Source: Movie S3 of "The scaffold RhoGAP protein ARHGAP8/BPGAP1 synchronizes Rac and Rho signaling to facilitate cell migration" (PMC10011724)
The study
The authors change the level of BPGAP1, a multidomain scaffold protein that acts as a GAP for RhoA, in human breast cancer cell lines, and test what it does in cell shape, cell movement and Rho GTPase signalling.

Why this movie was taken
It is the overexpression test in the cell-spreading assay, alongside knockdown movies in another line, MCF7. MDA-MB-231 cells stably expressing mCherry alone (left panel, vector control) or mCherry-BPGAP1 (right panel) were seeded on dishes coated with rat tail collagen type I and filmed live. The frames are greyscale and look like transmitted light; no mCherry colour is visible, so protein location cannot be read from them. The clock starts at 0 min and the caption gives 105 min in total; 22 frames means about 5 min per frame (the caption's 3 frames per second is probably playback speed). Scale bar 70 µm (white line, top right).

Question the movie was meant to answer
How do the shape and spreading of cells after seeding compare between the control and mCherry-BPGAP1 cells?

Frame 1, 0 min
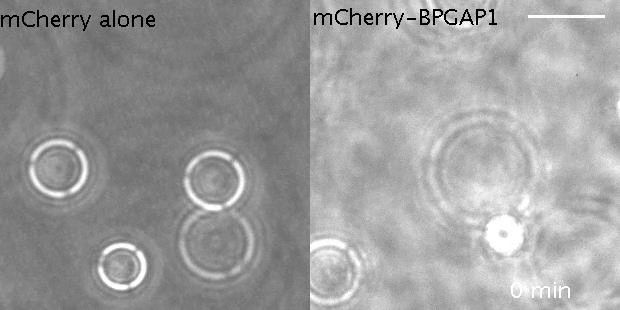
These are MDA-MB-231 breast cancer cells, freshly detached and about to rebuild their shape on collagen I. In such cells, collagen is normally gripped by integrins, mainly α2β1. Their signalling activates Rac1 and Cdc42, which drive Arp2/3-dependent actin protrusion at the margin, while RhoA, through ROCK and myosin II, maintains cortical tension and later builds contractile adhesions. Spreading therefore depends on protrusion overcoming a cortex that holds the cell round. BPGAP1 speeds GTP hydrolysis on RhoA and, as a scaffold, can also bring other signalling proteins together, so excess BPGAP1 could relax the cortex, redirect protrusion, or both. The movie tests the outcome for cell shape against mCherry alone.

At 0 min the distinct cells of both populations look circular, as expected when cortical tension dominates and few adhesions have formed. Nearly all are out of focus, though, so thin lamellipodia could not be seen even if present. Four control cells appear as rings about 40-60 µm across; one BPGAP1 cell is a compact, highly refractile sphere beside a broader, fainter ring. Ring width reflects defocus rather than spread area, and the differing rings suggest cells at different heights. The cells may thus differ in how far they have settled, a head start unrelated to BPGAP1.

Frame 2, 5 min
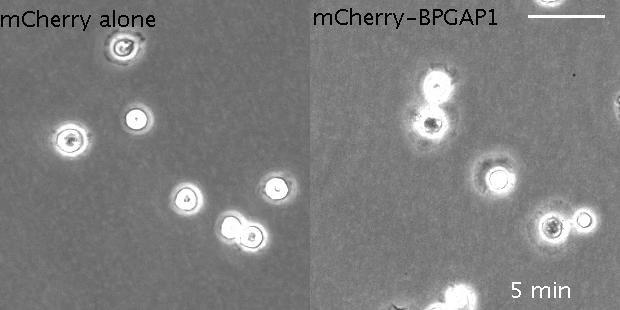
The cells are on the collagen and at the attachment stage, with cortical tension still holding nearly all of the bodies round. Their strong phase brightness indicates tall, nearly spherical bodies, and against the scale bar they measure roughly 20-25 µm across, far less than the 40-60 µm rings at 0 min. That drop reflects cells coming into focus, not contraction. Cell positions do not match between the two frames, so cells drifted or the field changed, and individuals cannot be followed across this interval.

Most control cells have smooth outlines; the topmost has a finely scalloped dark rim and another a slightly uneven one, as if protrusion were just starting. At least three BPGAP1 cells already rest on a faint, granular skirt about 40-45 µm wide, lopsided around the central cell. A small round body about 15 µm across beside one of them has a bright halo but no such skirt, so the skirts are probably real thin lamella rather than halo. These BPGAP1 cells may be slightly ahead in spreading, but an earlier landing would look the same, so no BPGAP1 effect is established yet.

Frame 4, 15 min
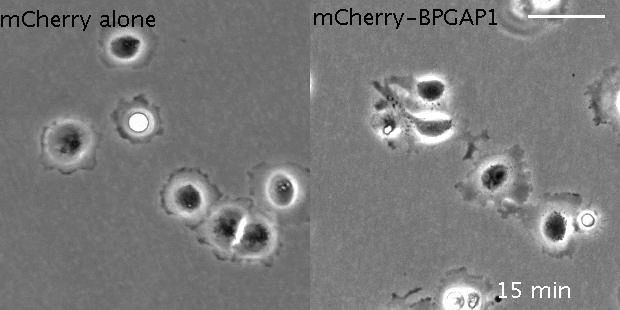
Both populations have moved from attachment to active spreading: actin-driven protrusion is now overcoming cortical tension, and most rounded, refractile bodies have flattened into phase-dark centres with thin lamellae. Control cells spread almost evenly in all directions, with a continuous, finely scalloped skirt by 10 min that widens to about 50 µm across by 15 min. One control body stays tall inside its skirt, so the margin can advance before the body flattens.

BPGAP1 cells spread less evenly. By 10 min the clustered cells and the rightmost cell already put out separate dark patches of lamella. The central cell still has a nearly circular skirt then, about 60 µm wide, but by 15 min its margin is split into jagged lobes reaching about 70 µm. In the upper cluster, one cell becomes crescent-shaped with a drawn-out end. Lower RhoA activity could weaken the tension that coordinates the margin, while local Rac1 activity could favour separate protrusions; neither is measured here. A head start, neighbour contact and few cells still limit the comparison. The small round body beside the rightmost cell does not spread, and at about 15 µm across it may be a fragment or dying cell rather than a late spreader.

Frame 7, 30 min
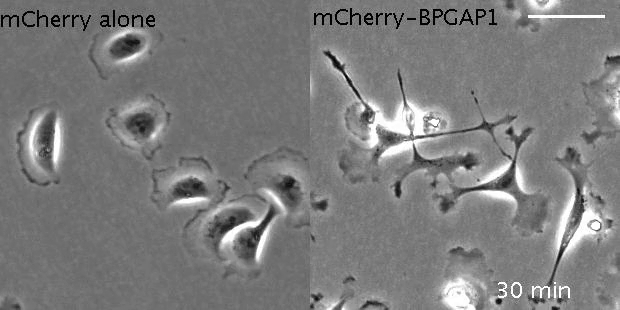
The two populations now break symmetry differently. Control cells keep one continuous lamella and begin to polarise it: the isolated leftmost cell is already lopsided at 25 min and a crescent by 30 min, with a broad front and a smooth rear. The control body still tall at 15 min flattens by 25 min, and one clustered cell narrows toward its neighbour.

Most of the BPGAP1 cells that can be followed abandon the disc between 20 and 30 min. The central cell loses the margin between its lobes, leaving three arms with splayed tips by 25 min; the cell beside the small round body becomes a spindle about 130 µm long by 30 min. In the cluster, a fan collapses into thin branches on a long process while its body shifts away. Two BPGAP1 cells at the edges of the field still keep broad, ragged lamella, so the change is not universal. Processes thus form partly by retraction between anchored tips, as well as by outgrowth. The inward-curved edges suggest that tension persists, so excess BPGAP1 probably patterns RhoA activity rather than abolishing it. A settling head start explains these shapes less well.

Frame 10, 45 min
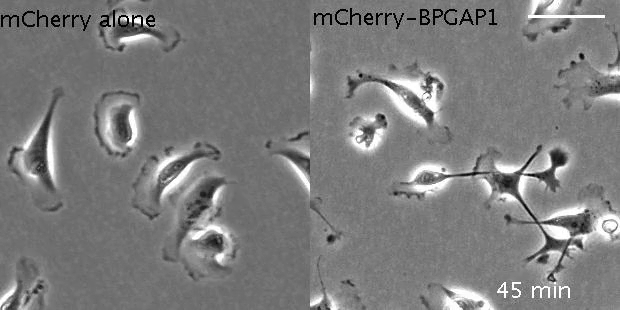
Both populations keep remodelling, but control cells polarise into movers while BPGAP1 cells keep building and retracting separate arms. Control cells sharpen a front-rear axis: the disc-like cell becomes a crescent with a broad front and smooth, concave rear, and the leftmost crescent stretches from about 75 to 110 µm, keeping lamellae. Elongation is therefore not unique to BPGAP1; multiple thin arms are the better distinction. One clustered control cell looks taller and brighter by 45 min, perhaps contracting.

In the BPGAP1 cluster, the process pointing away from the other cells keeps its tip nearly in place until 40 min, then pulls back about 45 µm and thickens by 45 min, suggesting adhesion release under tension. The central cell's left arm, about 55-60 µm long, turns beaded and kinked by 40 min and is gone by 45 min, replaced by lamella around the body, while its broad fan narrows to a stalk. The spindle becomes multi-armed by 35 min. Excess BPGAP1 probably lets protrusions compete locally without a dominant front. In this cell line on collagen, ROCK inhibition also gives multi-polar cells with competing lamellipodia (PMC7380942), so weaker RhoA-ROCK signalling is one plausible route; contacting neighbours may also contribute.

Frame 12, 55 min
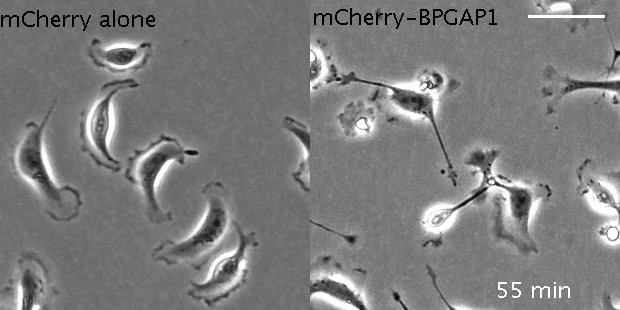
Both populations are now converting spread area into traction, through different geometries. Control cells act as single units: the former disc thins into a long crescent and moves about 15-20 µm toward its convex, lamellar side, while two others extend a side tail by 50 min and largely withdraw it by 55 min. The bright clustered control cell respreads, so any contraction was transient.

BPGAP1 cells carry tension along slender arms. The upper spindle's lower tip advances about 40 µm while the arm behind it thins, so outgrowth contributes here alongside narrowing. The left cluster cell, whose long process crosses over the central cell until 50 min, loses most of its lamella and rounds up as that process shortens from roughly 110 to 60 µm by 55 min, suggesting tip release under myosin pull. Contractility evidently survives excess BPGAP1. The process now ends at a fan lying where the central cell's upper end had been, so which cell owns that fan is unclear. The central cell itself drops its branched lower arm and opens a broad lamella along one side.

A small BPGAP1 body with refractile inclusions, rounded and lobed at 45-50 min, reopens into a ragged disc about 40 µm wide, as it had around 30-40 min. It neither polarises nor grows arms, and may be a poorly spreading or unhealthy cell.

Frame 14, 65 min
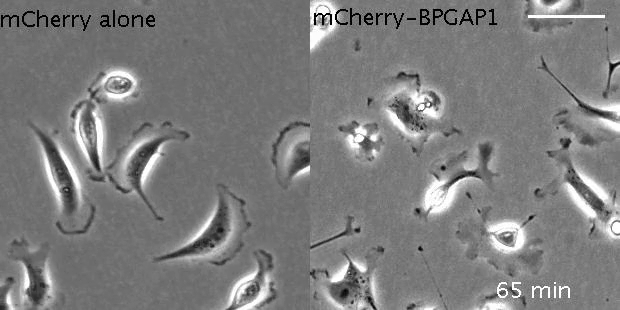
Cells in both populations now trade one protrusion for another, but the BPGAP1 cells do so more drastically, dropping whole arms. The upper BPGAP1 cell loses its left arm by 60 min while its lower arm, about 65 µm long, reaches the cluster. By 65 min that arm is gone too and the body is surrounded by ragged lamella. Losing it within 5 min fits adhesion release with tension-driven recoil, and the new lamella shows that arm-bearing is a reversible state. The triangular cluster cell pulls away from its neighbour and forms a tall body over a broad, thin lamella. As the two part, the fan whose owner was unclear at 55 min stays with the left cell; that cell's process bends and regains lamella, so it is probably less taut. The small ragged disc draws back into short lobes, so it is still cycling without polarising.

Among controls, the lower crescent sharpens into a lamellar front and tapered tail. Two touching cells lose lamella and one rounds up, so retraction is not BPGAP1-specific.

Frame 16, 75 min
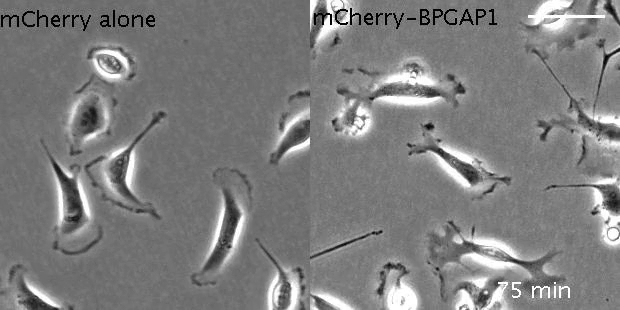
Several BPGAP1 cells now resolve into two-ended shapes, with opposing fans pulling on a narrow body and no single front. The upper cell, ragged at 65 min, extends a long process toward the cluster by 70 min, then lies along a different axis by 75 min with that process gone and spread tips at both ends. The left cluster cell flattens again; its splayed process thins to a short arm while a fan on the opposite side takes over. The lower cell draws its broad lamella into a spindle, growing from about 80 to 125 µm. Arms therefore regrow after loss, supporting the 65 min reading of reversibility. Probably protrusion sites keep competing while remaining contractility narrows the sides.

Controls rearrange more gradually. The leftmost cell advances about 20 µm behind a smooth lamella, tail following. However, the lower crescent gains lamella at its former tail and another control draws out two arms, so earlier notes made control polarity sound too stable.

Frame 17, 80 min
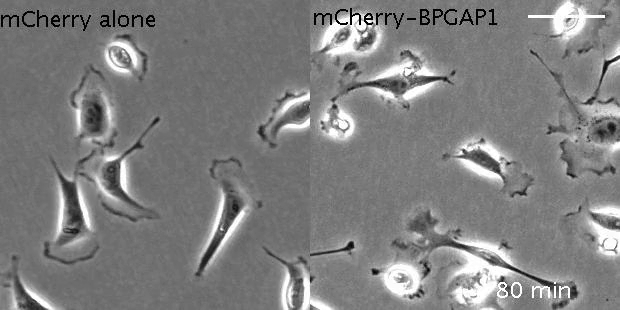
Excess BPGAP1 still allows vigorous protrusion, but the cells keep switching between drawn-out arms and broad lamellae. The upper cell's two end fans collapse into tapering arms, while small ruffles appear on its flanks. The cell below it withdraws its branched arm by about 30 µm and opens a fan at the opposite end, so the two-ended state noted at 75 min can resolve into one front. The lower spindle stretches from about 120 to 165 µm as its far arm grows outward. Near the right edge, a branched cell flattens and spreads a wide lamella below its body while keeping its long upper arm anchored, so both protrusion types can coexist. Probably local actin assembly competes with adhesion turnover and residual contractility.

Among controls, the lower crescent recovers one broad front as its opposite end tapers into a tail, and the leftmost cell's lamella advances about 10 µm with the tail following. Control polarity thus wavers but recovers.

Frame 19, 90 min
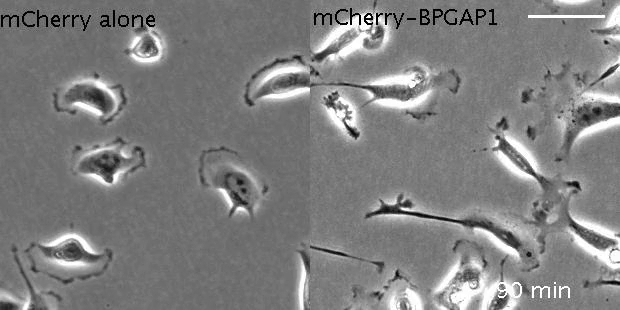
Control cells complete a migration cycle by releasing their rears, while BPGAP1 cells release some processes and hold others. The lower crescent, now the rightmost complete control cell, broadens its lamella as its tail thins; the tail then recoils roughly 55 µm between 85 and 90 min. The leftmost cell also brings its tail in, most of it in the last 5 min, and is left as a fan about 80 µm wide; the two upper cells also become compact. Rear adhesion release under myosin II tension probably drives this; MDA-MB-231 cells given a ROCK inhibitor fail to retract their tails (PMC7380942).

Among BPGAP1 cells, the lower spindle loses its far arm only after 85 min and forms blunt lamella there, yet keeps its opposite long arm. The upper cell opens a fan while its opposite arm stays long and thin. Uneven adhesion release could explain this; retraction is not blocked. Two cells extend lamellae that meet by 90 min, so contact may now influence their shape. The 80 min note's coexisting arm and lamella were short-lived: the right-hand cell's broad lower lamella has narrowed to a taper, and lamella has replaced its upper arm.

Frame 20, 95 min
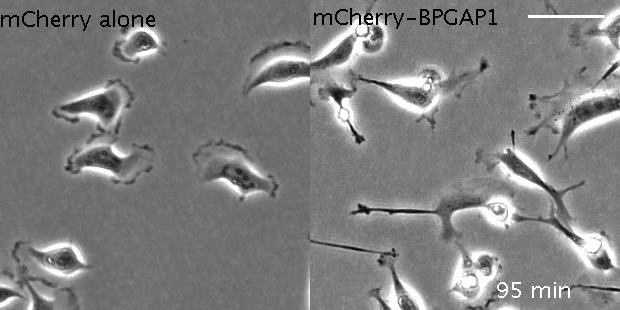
The BPGAP1 cells collapse broad lamellae back into thin arms. The two whose lamellae met at 90 min lose that shared sheet within 5 min, leaving narrow branches between their bodies. This resembles contact inhibition, which in other cells involves local actin disassembly and RhoA activation, but contact is not required: the upper cell's fan also narrows to a tipped arm while its opposite long arm shortens and thickens. Probably lamellar actin turns over faster than adhesions release, so anchored strands outlast the sheet.

The lower spindle keeps its straight arm, while its former blunt front becomes a tall, refractile bulge and lamella appears along its side. A neighbour below rounds up after losing its fan. Residual contractility probably contributes to both.

Among controls, the leftmost cell loses most of its fan, confining lamella to one end, while the compact top cell gains a one-sided lamella. The lower crescent, compact since its tail recoiled, keeps a broad lamella at its front. Two neighbours bring their lamellae close together without branching. Controls therefore retract too, but around broad margins rather than arms.

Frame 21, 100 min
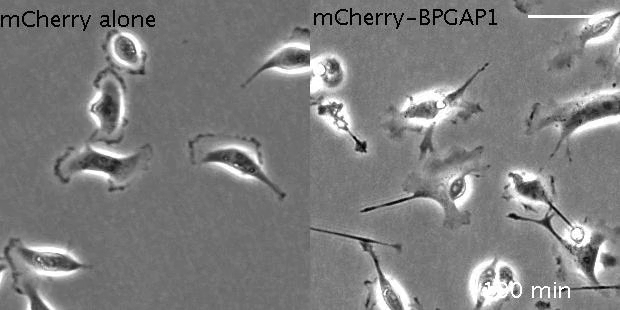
Excess BPGAP1 leaves cells able to rebuild broad lamellae quickly, but often with an arm still anchored. The lower spindle's tall bulge flattens to a lens-shaped body as wide lamella opens around it. Its straight arm shortens from roughly 75 to 50 µm while the tip shifts only about 10 µm, so the spreading body probably absorbs the arm's base. The bulge at 95 min was thus transient. The upper cell reverses too: its long left arm gives way to lamella, while its opposite fan narrows to a thin arm whose tip stays in place.

The right-hand spindle draws into a ragged body joined by a taut strand to a refractile sphere by its neighbour. Dark patches beside it may be adherent retraction remnants. Residual contractility and uneven adhesion release probably drive this.

Among controls, the lower crescent again broadens its front and draws out a tapered tail, while the triangular cell loses its side tail and turns to a new axis. Both keep continuous margins.

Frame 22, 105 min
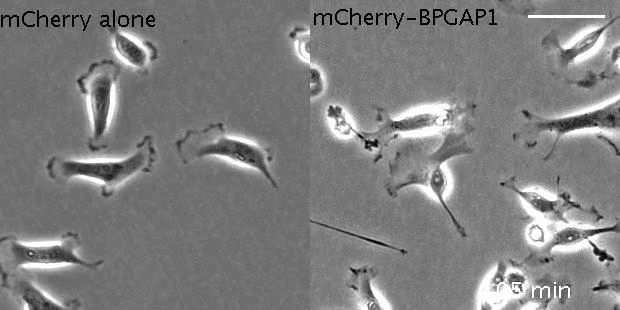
In the last interval, the BPGAP1 cells again swap arms for lamellae. The lower spindle gives up its straight left arm and keeps a lamella on that side, while its lower lamella narrows into a thin arm about 40 µm long whose tip moves out only 10-15 µm, so sheet collapse contributes more than outgrowth. The upper cell loses its long arm and becomes refractile and bleb-like at that end, as expected if released membrane and cortex recoil under residual tension.

The right-hand ragged cell becomes bipolar and its strand is gone. The refractile sphere at the strand's far end has left its place on the neighbour and shifted about 35 µm, closing from roughly 60 to under 30 µm from the ragged cell's centre. The strand may therefore have been a real tether that shortened and dragged the sphere along, although the neighbour also rearranges.

Controls mostly move as units: the crescent's front and tail each shift roughly 10 µm, and an upper cell forms one front and a narrow tail. At 105 min, excess BPGAP1 thus appears to favour unstable, branched spreading rather than preventing it, although RhoA activity was not measured and few cells are visible.

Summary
Spreading on collagen pits actin-driven protrusion and adhesion against cortical and myosin tension, a balance that integrin, Rac1/Cdc42 and RhoA signalling normally sets. Cells of both lines were out of focus at 0 min and attached with mostly round bodies at 5 min, when some BPGAP1 cells probably already had thin skirts; both lines had lamellae by 10-15 min, so excess BPGAP1 did not prevent attachment or early spreading. Controls widened as nearly even discs. From 25-30 min they polarised into crescents with a broad front and smooth rear, and later moved, wavered and released tails (one recoiled about 55 µm at 85-90 min). BPGAP1 cells had patchy or jagged margins by 10-15 min, and most of those that can be followed lost lamella between anchored tips at 20-30 min, leaving branched or spindle shapes; two at the field edges kept broad sheets. From then to 105 min they repeatedly swapped arms for lamellae, often within 5 min. Recoil and rounding show that they could still contract. Probably BPGAP1 alters where and when tension acts, rather than abolishing it. In this cell line on collagen, ROCK inhibition also gives multi-polar cells, but those fail to retract tails (PMC7380942), whereas these BPGAP1 cells do withdraw arms.

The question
The movie answers the question partly. The shape difference is fairly clear: at 30 min controls have mostly continuous, broad lamellae, while several BPGAP1 cells have thin, branched arms. At 65 and 90 min arms and ragged sheets persist alongside more compact controls. The companion MCF7 movies point the same way: two control cells carry many short, lobed protrusions, while the best-spread BPGAP1-knockdown cell forms a smooth disc and then a crescent, but these too show very few cells. The difference is not absolute. Some controls grow tails or several lamellar ends (65 and 105 min), and some BPGAP1 cells spread broad sheets (65 and 105 min). The movie does not establish whether BPGAP1 changes spreading speed or area: the 0 min cells are out of focus, cells settle at different times, the BPGAP1 cells are more crowded, and few are visible. RhoA activity and the GAP domain's role are untested.

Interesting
1. BPGAP1 arms often form when lamella withdraws between tips that stay put (20-25, 90-95 min). Adhesions may outlast the actin sheet. I am fairly confident about the geometry, less about the cause. Image paxillin and F-actin together, and compare a GAP-dead BPGAP1 and ROCK inhibition.

2. Two BPGAP1 cells lose a shared lamella within 5 min of meeting (90-95 min). This could be contact inhibition, or the spontaneous collapse also seen without contact. Two touching controls also lose lamella (60-65 min), without branching. Confidence is low with one BPGAP1 encounter. Compare collapse rates in sparse and touching cells of both lines, with a RhoA biosensor.

3. Small refractile spheres and lobed bodies lie beside BPGAP1 cells and are hardly seen among controls. One sphere, about 15 µm wide, is there from 5 min, before its neighbour visibly branches, so it was not shed by arm retraction; it stays with that neighbour until 100 min, then shifts about 35 µm toward a cell that had been joined to it by a strand. They could be fragments, blebs, or dying cells perhaps unrelated to BPGAP1. Their presence is clear, but their identity and link to BPGAP1 are uncertain. Stain for DNA, membrane and annexin V, and count them in several fields per line.

